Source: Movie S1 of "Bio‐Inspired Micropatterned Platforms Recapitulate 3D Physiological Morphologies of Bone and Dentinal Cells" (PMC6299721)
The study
The authors make a nanofibrous matrix by electrospinning methacrylate-modified gelatin, then use a photomask and UV light to crosslink a PEG hydrogel around circular gelatin areas called microislands. The PEG surround is designed to be non-adhesive to cells. Microislands of 25, 40 and 60 µm diameter are used in the study. They test how human stem cells interact with this matrix.

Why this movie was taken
It follows human dental pulp stem cells (DPSCs) after they are seeded onto the micropatterned matrix. Cells appear red on a grey background; the live dye or reporter is not stated. The two dark circles are presumably two microislands, seen in one field from above. The view looks like a 3D rendering with ruler ticks along the edges, but no units are readable. No clock is printed, and the frame interval, total duration and microisland size in this movie are not stated.

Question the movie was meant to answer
How do the cells behave on and around the microislands after seeding, and how do their position and shape change over time?

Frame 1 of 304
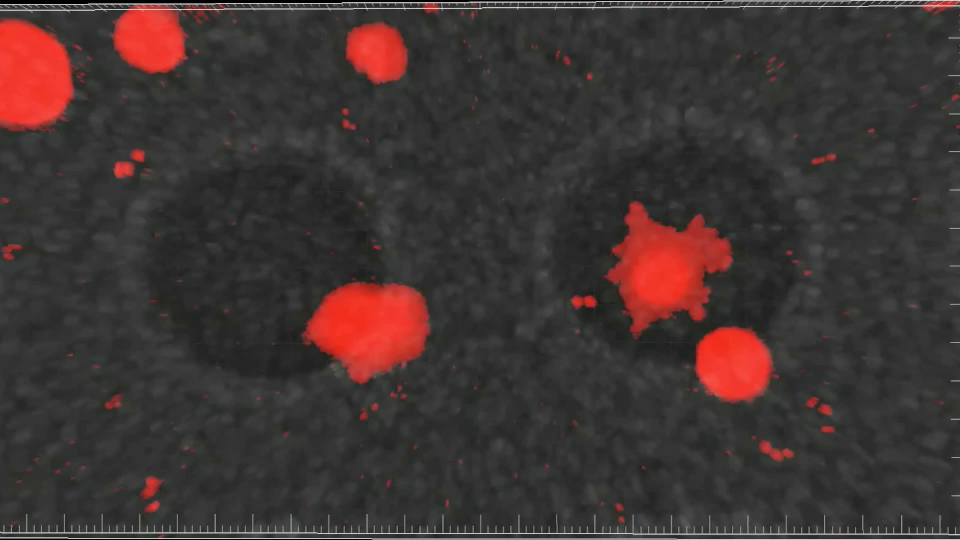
Dental pulp stem cells are mesenchymal cells that need anchorage, and here they settle on a surface offering two very different footings. Gelatin is denatured collagen and keeps RGD-type motifs that integrins can bind; once bound, integrins cluster into adhesions, and actin polymerisation pushes the membrane outward so the cell flattens and pulls on the fibres. Hydrated PEG resists protein adsorption and offers almost no integrin ligand, so a cell resting there should stay round and weakly held. The experiment asks whether this contrast is enough to bring cells onto the islands, hold them there and set their shape.

The cells are already at different stages of attachment. On one presumed island, a cell has begun to spread, with a thick central body and a thin, spiky margin of short protrusions on several sides, as expected if it is gripping gelatin all around. A round neighbour sits at that island's rim without visible protrusions. At the other island, a larger cell, or possibly two touching cells, straddles the edge, with a blunt point reaching onto the gelatin and another over the PEG; most of that island is still empty. The three cells out on the PEG are rounded, consistent with poor adhesion, though recently seeded cells would look the same.

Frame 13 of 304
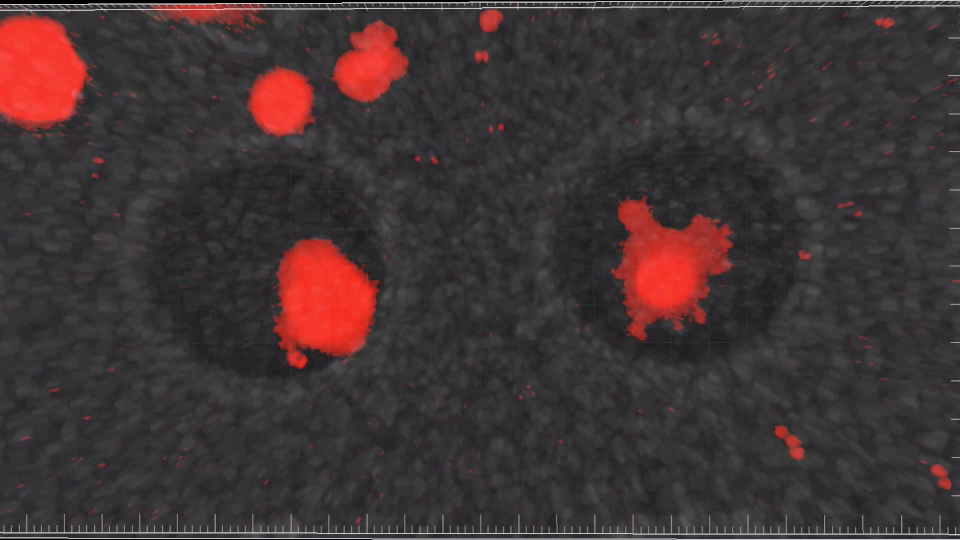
The gelatin is already retaining cells that the PEG lets go. The cell straddling the island edge has moved inward in two visible steps and now lies entirely on the gelatin, with a small ragged protrusion at its base. Probably its integrins gripped on the gelatin side while the PEG side had nothing to hold it, so actomyosin contraction drew the body inward; passive drift followed by capture would look similar.

The round cell at the other island's rim has left. A similar round cell, probably the same one, appeared farther out on the PEG and is now gone from view, as expected without firm adhesion. The spread cell beside it stayed put, remodelling its margin: two arms now flank a concave edge, the shape membrane takes when pulled between anchored points. Cells on the PEG remain mostly rounded; one is now lobed, through blebbing or an overlapping neighbour, and another has apparently shifted toward the first island.

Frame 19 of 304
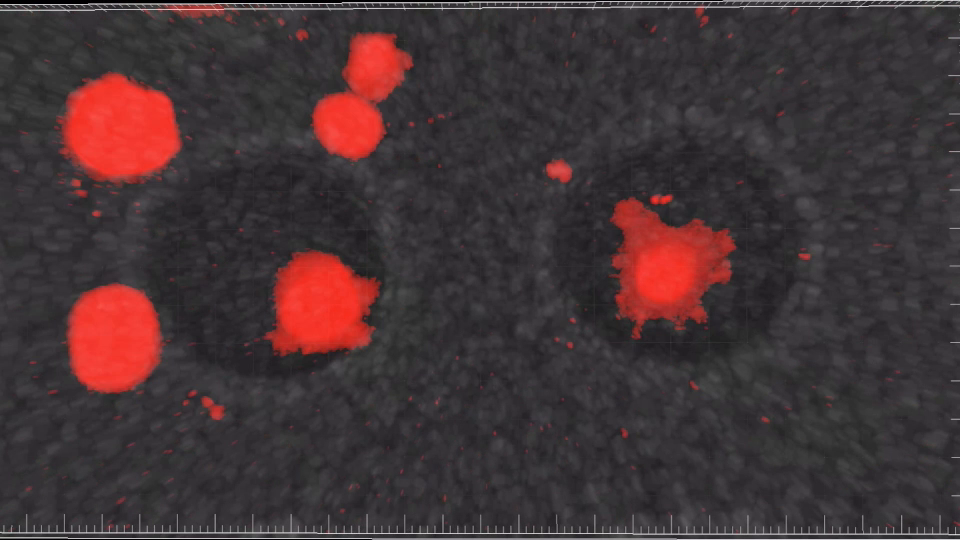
The cell that moved fully onto its gelatin island has now begun to spread there. Its thick body is rounder, and a thin, ragged skirt flares from its base on both sides, with another protrusion reaching the island rim. Probably new integrin adhesions are letting actin-driven membrane advance over the fibres, which makes capture by adhesion more convincing than a chance resting place. Its neighbour on the other island keeps its central body in place while the margin between its two arms fills in, so the concave edge becomes shallower: protrusion is catching up between anchored points.

Cells on the PEG still travel without flattening. A large round cell and a smaller one have both shifted in roughly the same direction, which suits passive drift or rolling better than crawling; the smaller now touches the formerly lobed cell. Another smooth, oval cell has arrived beside the first island, by drifting in or settling from the medium, but has not visibly gripped the gelatin.

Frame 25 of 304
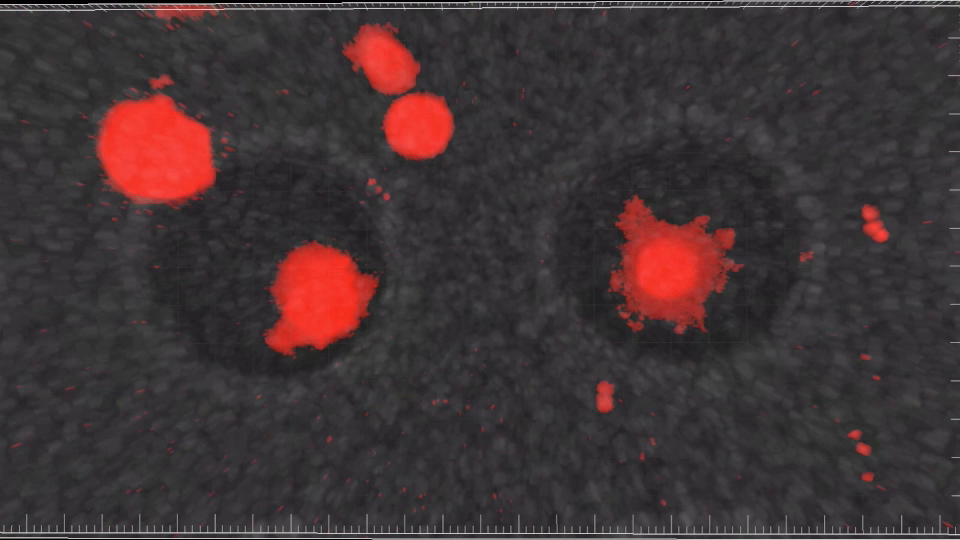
The cells gripping gelatin are testing their footing rather than spreading steadily. On the first island, the captured cell has kept its place but withdrawn much of the thin skirt at its base, leaving one blunt protrusion toward the island's interior and a short one at the rim. Spreading here is therefore reversible: young adhesions that do not mature under actomyosin tension probably come apart, and the membrane they held retracts. The other island's cell also holds its centre while its margin is redrawn; the concave edge has largely filled, while the arms beside it have narrowed or shortened.

The smooth oval cell beside the first island has left the field, showing that proximity to gelatin was not enough to hold it. The large round cell has moved onto the same island's rim, probably by drift, and now overhangs the gelatin without flattening. Its centre is still outside the rim, so the underside that bears its weight probably rests on PEG. On the PEG, the smaller round cell has swung past its neighbour while staying close, suggesting at most a weak cell–cell contact; that neighbour is now oval with one ragged end.

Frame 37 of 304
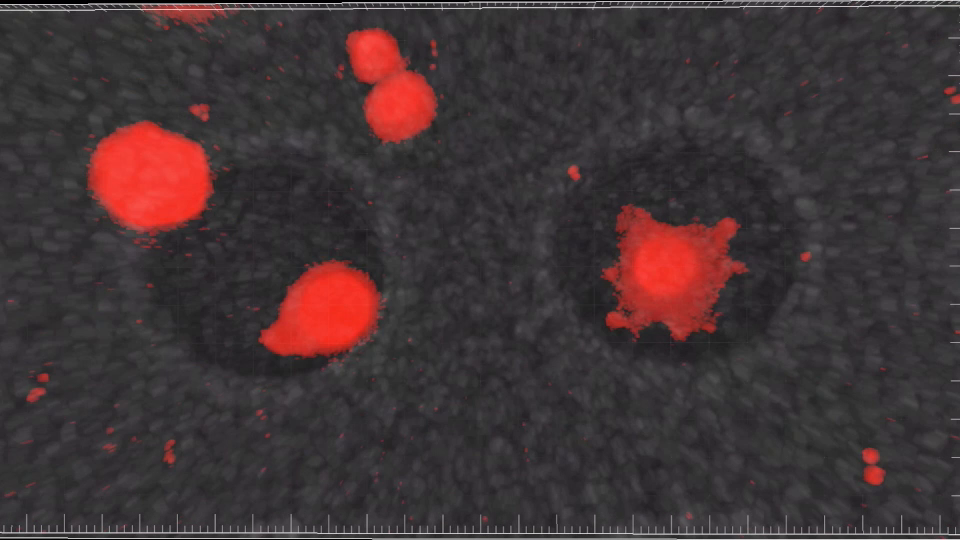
The two gelatin-bound cells are now organising their grip differently. On the first island, the captured cell has polarised: its rim-side protrusion has gone, while the one along the island's edge first narrowed, then broadened into a smooth taper, leaving a teardrop-shaped cell. Its body has slid slightly toward the rim, so this taper could be a leading protrusion or a still-attached tail; its next movement should tell.

The other island's cell keeps its centre and becomes squarer, with its margin drawn into several corners and shallow concave edges between them. Adhesions are probably concentrating at those corners, with actomyosin tension pulling the membrane inward between them.

On the PEG, one of the paired cells lengthened and then rounded up, as expected if an extension finds no anchorage. The pair has stayed in contact, so their adhesion may be stronger than I suggested. The large cell first overhung the first island further, with a blunt corner over the gelatin, then backed off partway and rounded. It still overlaps the rim but has not been captured, so lying partly above gelatin is not enough to start spreading.

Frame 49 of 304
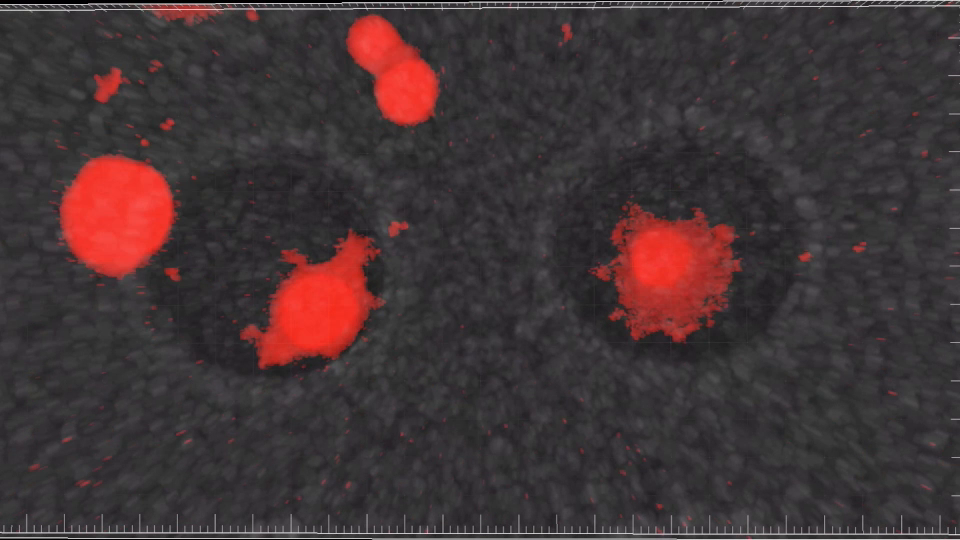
The captured cell on the first island has answered the question its taper raised: it did not crawl off in either direction but became bipolar. A second arm grew from the opposite end, following the island's rim, while the first arm stayed. Finer ragged projections then appeared along the sides and ends, and the body shifted slightly inward from the rim. Adhesions at both ends probably now pull against each other and hold the body between them. Because both arms lie on gelatin near its edge, the PEG boundary may be steering protrusion along the rim.

The other island's cell has filled most of the concave edges between its corners, giving a more continuous, finely ragged skirt, so those corners were not permanent anchors.

The large cell has slid along the outside of the first island by about two-fifths of its diameter. It is still round and still overhangs the rim, with only slightly less of it over gelatin, which suits rolling or drift better than crawling. On the PEG, the pair swings about its contact without separating, and a thin bridge now joins the two cells, probably a protrusion from one gripping the other where the substrate offers no hold.

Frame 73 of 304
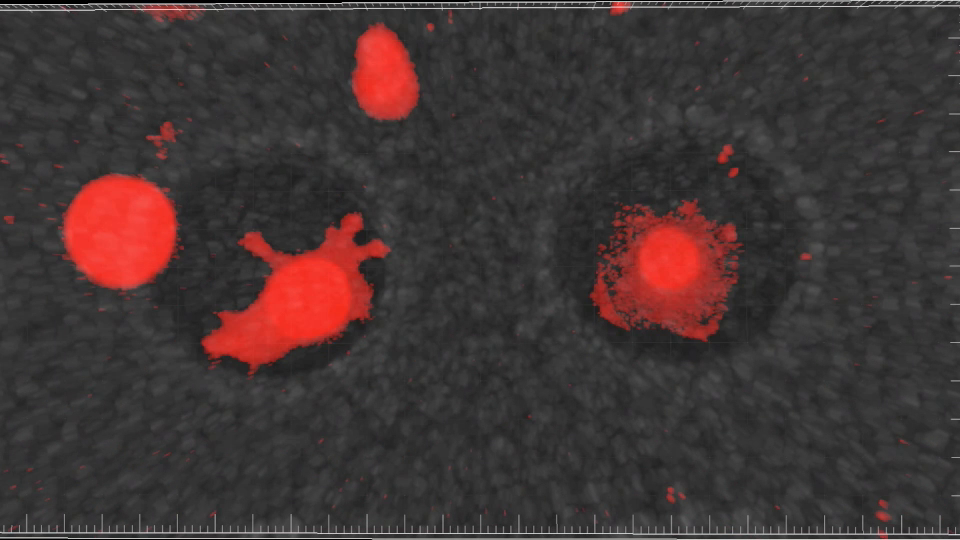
The captured cell on the first island has gone from bipolar to multipolar, adding footholds while its body shifts only slightly inward. Its footprint has grown from about 23% to 32% of the island. Its arm along the rim lengthened and then broadened into a flat sheet, a small stub grew into a distinct arm across the island's interior, and the opposite arm forked into two tips that end about at the rim. Probably actin-driven protrusions are finding gelatin fibres and the ones whose adhesions hold are kept. The interior arm means the PEG edge is not the only guide, as I had suggested; it may act more as a limit.

The other island's cell keeps a compact central dome while its skirt extends outward at one corner and looks patchy, probably because the membrane there is thin enough to give little signal.

On the PEG, the pair's two lobes have closed into one pear-shaped outline, through tighter cell–cell adhesion or one cell overlapping the other. The large cell stays round and almost in place, overhanging the first island's rim, still uncaptured.

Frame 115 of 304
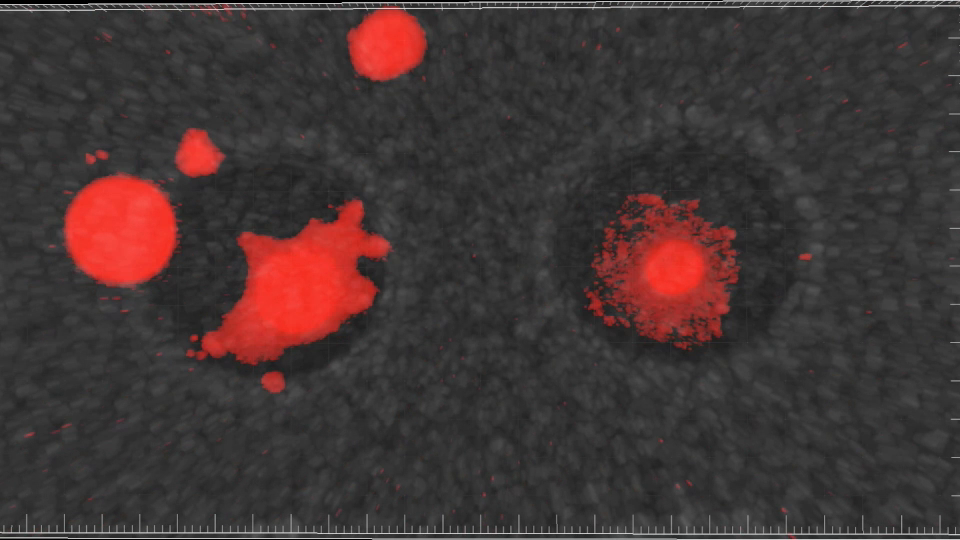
The captured cell on the first island is turning its separate footholds into a broad spread area. Its forked tips kept their places near the rim while membrane filled the gap behind them, and its narrow interior arm widened at the base into a corner with a concave edge beside it. Probably the arms that held became anchors, lamellipodia advanced between them, and actomyosin tension curved the free edges. The body shifted slightly inward and its dome merges more gradually into the margin, consistent with flattening. The outline still stops about at the rim, supporting the PEG edge as a limit.

The other island's cell has plateaued: its patchy skirt fluctuates without net spreading, and its dome shifted only slightly.

On the PEG, the pear-shaped pair rounded into one smooth body, so I can no longer tell whether it is two overlapping cells or one. A small irregular body, a fragment or small cell, came from beside this pair and travelled along the first island's rim. It overlapped the gelatin at three successive positions without spreading or stopping, so brief contact with the edge does not ensure capture. Another small body now lies at the rim's opposite side. The large cell remains round, still overhanging the rim.

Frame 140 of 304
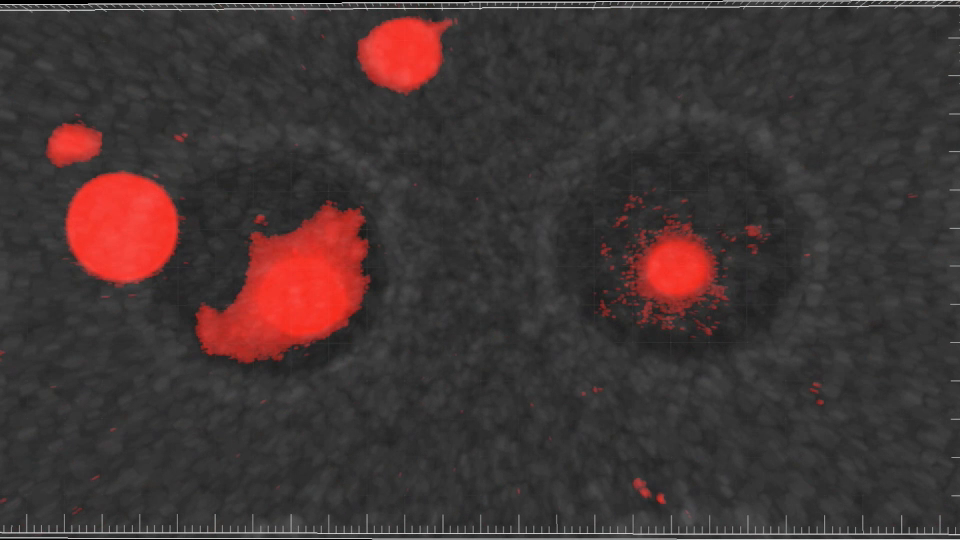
The captured cell on the first island is knitting its separate arms into one sheet curved along the rim. Of its forked tips, the one that reached the rim withdrew and the gap beside the other filled, leaving a continuous ragged margin that now stops short of the boundary. The interior arm narrowed to a knob and then withdrew into a corner, and the far arm broadened into a blunt lobe. Probably adhesions along the rim side are holding while contraction bows the inward-facing edge between them. The dome has shifted slightly toward the rim and stands out from a dimmer surround, but signal is falling across the field, so this cannot be read as a thinner sheet.

The other island's cell keeps its dome in place while its skirt fades over several steps to scattered specks. Retraction could explain this, but specks remain near and even beyond the former edge, and the first cell's sheet dims over the same period. A thin lamella dropping below detection is therefore likelier.

On the PEG, the small body on the far side of the first island's rim has drifted away. The irregular body that skirted the rim has gone on around the large round cell, which still overhangs the rim uncaptured. The rounded former pair now extends one thin process, without spreading.

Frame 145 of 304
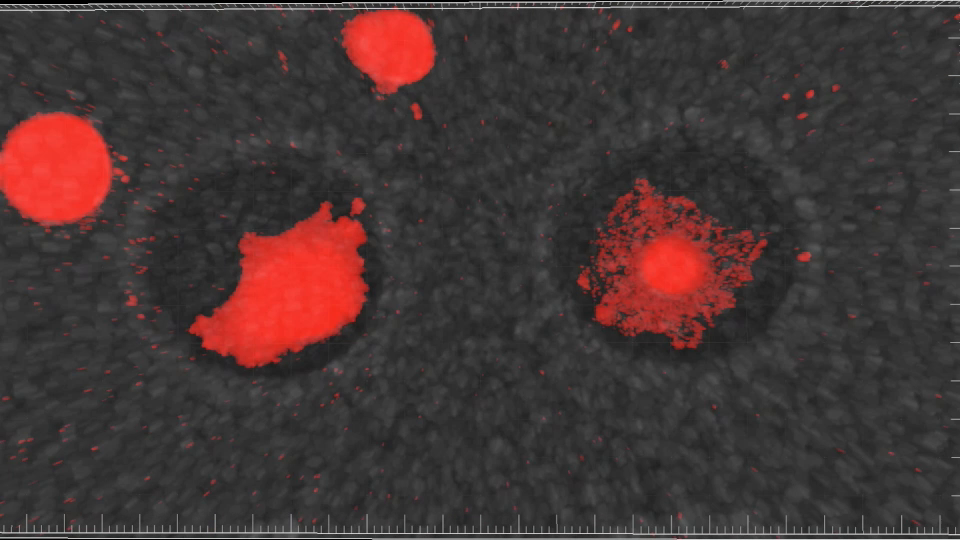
The other island's cell had not pulled back: its skirt is visible again as a broad, finely perforated sheet around an almost unmoved dome, reaching about where the outlying specks lay and covering about the area it had before it faded. Because faint specks also appear across the whole field, this is mostly a rise in displayed signal, so I favour a lamella that had been too thin to detect over retraction and rapid regrowth. The cell is probably well spread and very flat, with its bulk around the nucleus.

The first island's cell keeps its crescent along the rim, its inward edge still concave between two corners. Its far lobe has narrowed toward a point, probably a local retraction around a remaining adhesion. Its dome has blended into the sheet, but the brighter signal prevents reading that as flattening.

The large cell has left the rim it overhung. It moved outward by about three-quarters of its diameter in one step, after steps of about a tenth or less since shortly after frame 49, and is still round. So long rest against gelatin had not anchored it, and something moved the medium or more time passed before this recording. The small irregular cell is gone, as weakly held cells would be. The former pair lost its thin process and now bears a blunt nub elsewhere, without spreading.

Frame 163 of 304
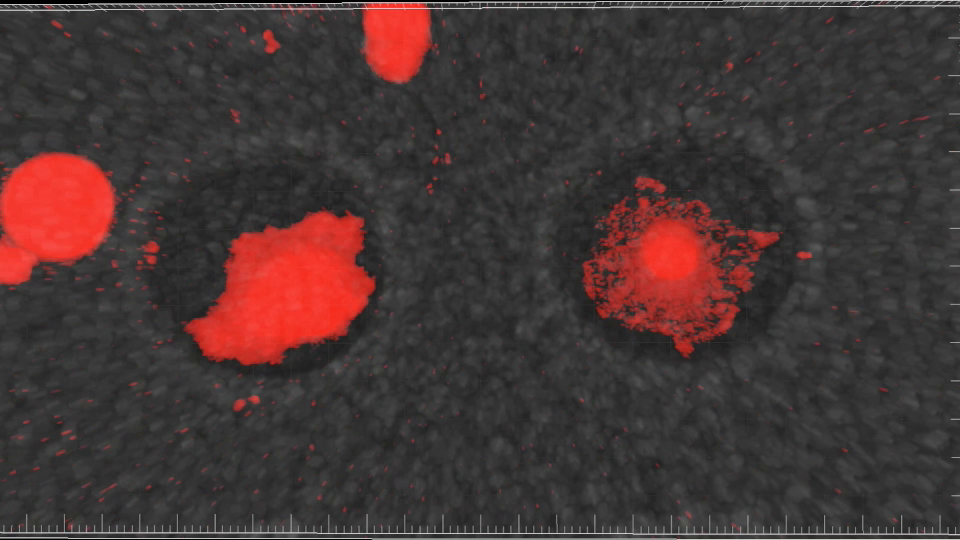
The captured cell on the first island is reclaiming gelatin along its inward-facing edge. The deep concavity between its two corners straightened first, and then a shallower notch re-formed as the interior corner pushed out and the far lobe, which had narrowed to a point, became blunt again. The separate tips near the rim also merged into one broad lobe. Probably lamellipodial growth is outpacing the contraction that had bowed this edge, while the rim-side margin, still held about at the island boundary, stays anchored.

The other island's cell keeps its broad, perforated skirt, supporting a thin lamella over retraction. Small points on its margin come and go, and one patch beyond it looks detached, probably joined by membrane too thin to detect. Its dome shifted only slightly.

On the PEG, the large cell slid about a third of its diameter alongside the island, still round, with a smaller body now touching it. The former pair became oval and is partly out of view, so drift or tumbling explains it better than spreading.

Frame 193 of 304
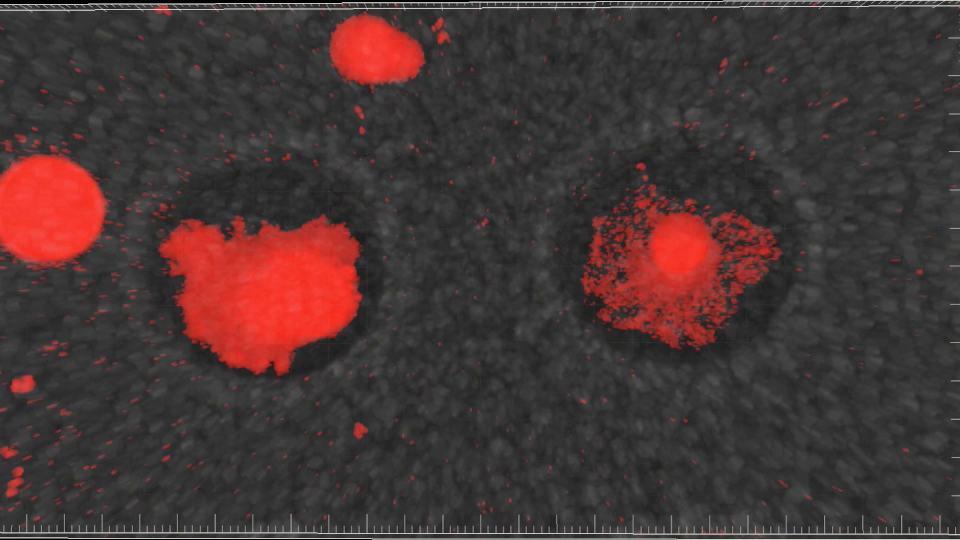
The captured cell on the first island is extending its sheet across the unused gelatin on its far side. A slender protrusion first emerged from the concave edge beside the far lobe, then thickened as a thin, briefly perforated membrane filled in behind it and absorbed that lobe. A second arm then pushed toward the far rim and widened, leaving short spikes along the inward edge. This sequence suggests that actin-rich protrusions find footholds and lamellipodia then fill between them. The opposite margin drew back slightly from the rim, so that side was less firmly anchored than I suggested; tension may be redistributing as the cell shifts its spread area.

The other island's cell keeps its thin skirt, filling in one side and losing a lower tip, while its dome becomes more distinct and shifts slightly.

On the PEG, the small body separated from the large round cell and drifted away. The former pair looks two-lobed again, favouring two attached cells tumbling together, though one blebbing cell remains possible.

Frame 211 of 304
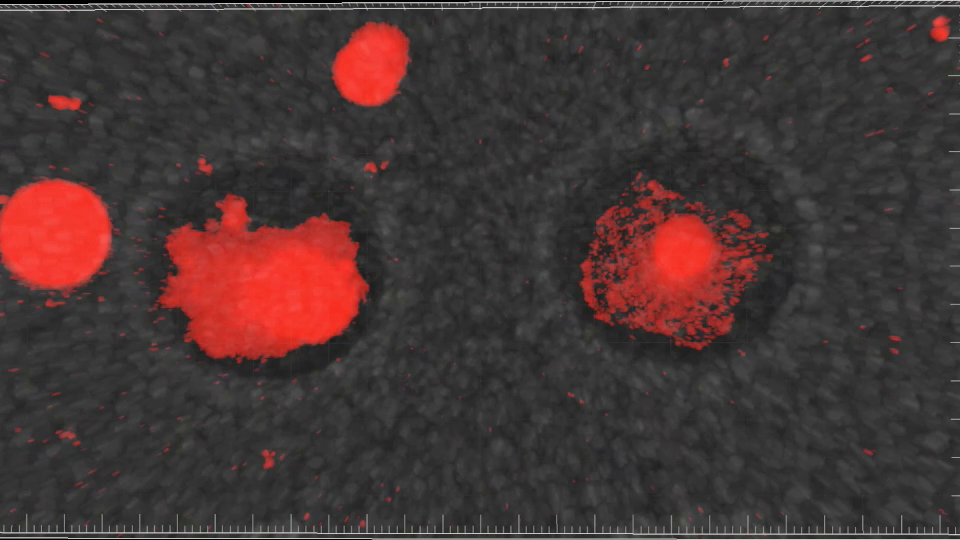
The captured cell on the first island is trading one part of its spread area for another rather than simply gaining ground; its footprint rose only about 3%. The arm it had pushed toward the far rim withdrew first, leaving a squarer outline, so that foothold did not mature. The same flank then sent out ragged membrane again, now spread farther along the rim, and most recently a knobbed protrusion pushed from the inward edge onto empty gelatin. Meanwhile the rim-side margin lost its projecting tips on one stretch, but the margin next to them advanced slightly, so this side is being remodelled without a general retreat. Probably adhesions are turning over, with actin assembly renewed where others let go; whether the new protrusion holds will show if the cell is shifting its territory.

The other island's cell redraws its thin skirt into a rounder outline with little net spreading.

On the PEG, the large cell drifts about a quarter of its diameter, still round. The former pair became oval, briefly bore a ragged projection, possibly a nearby fragment touching it, then was smooth again, without spreading.

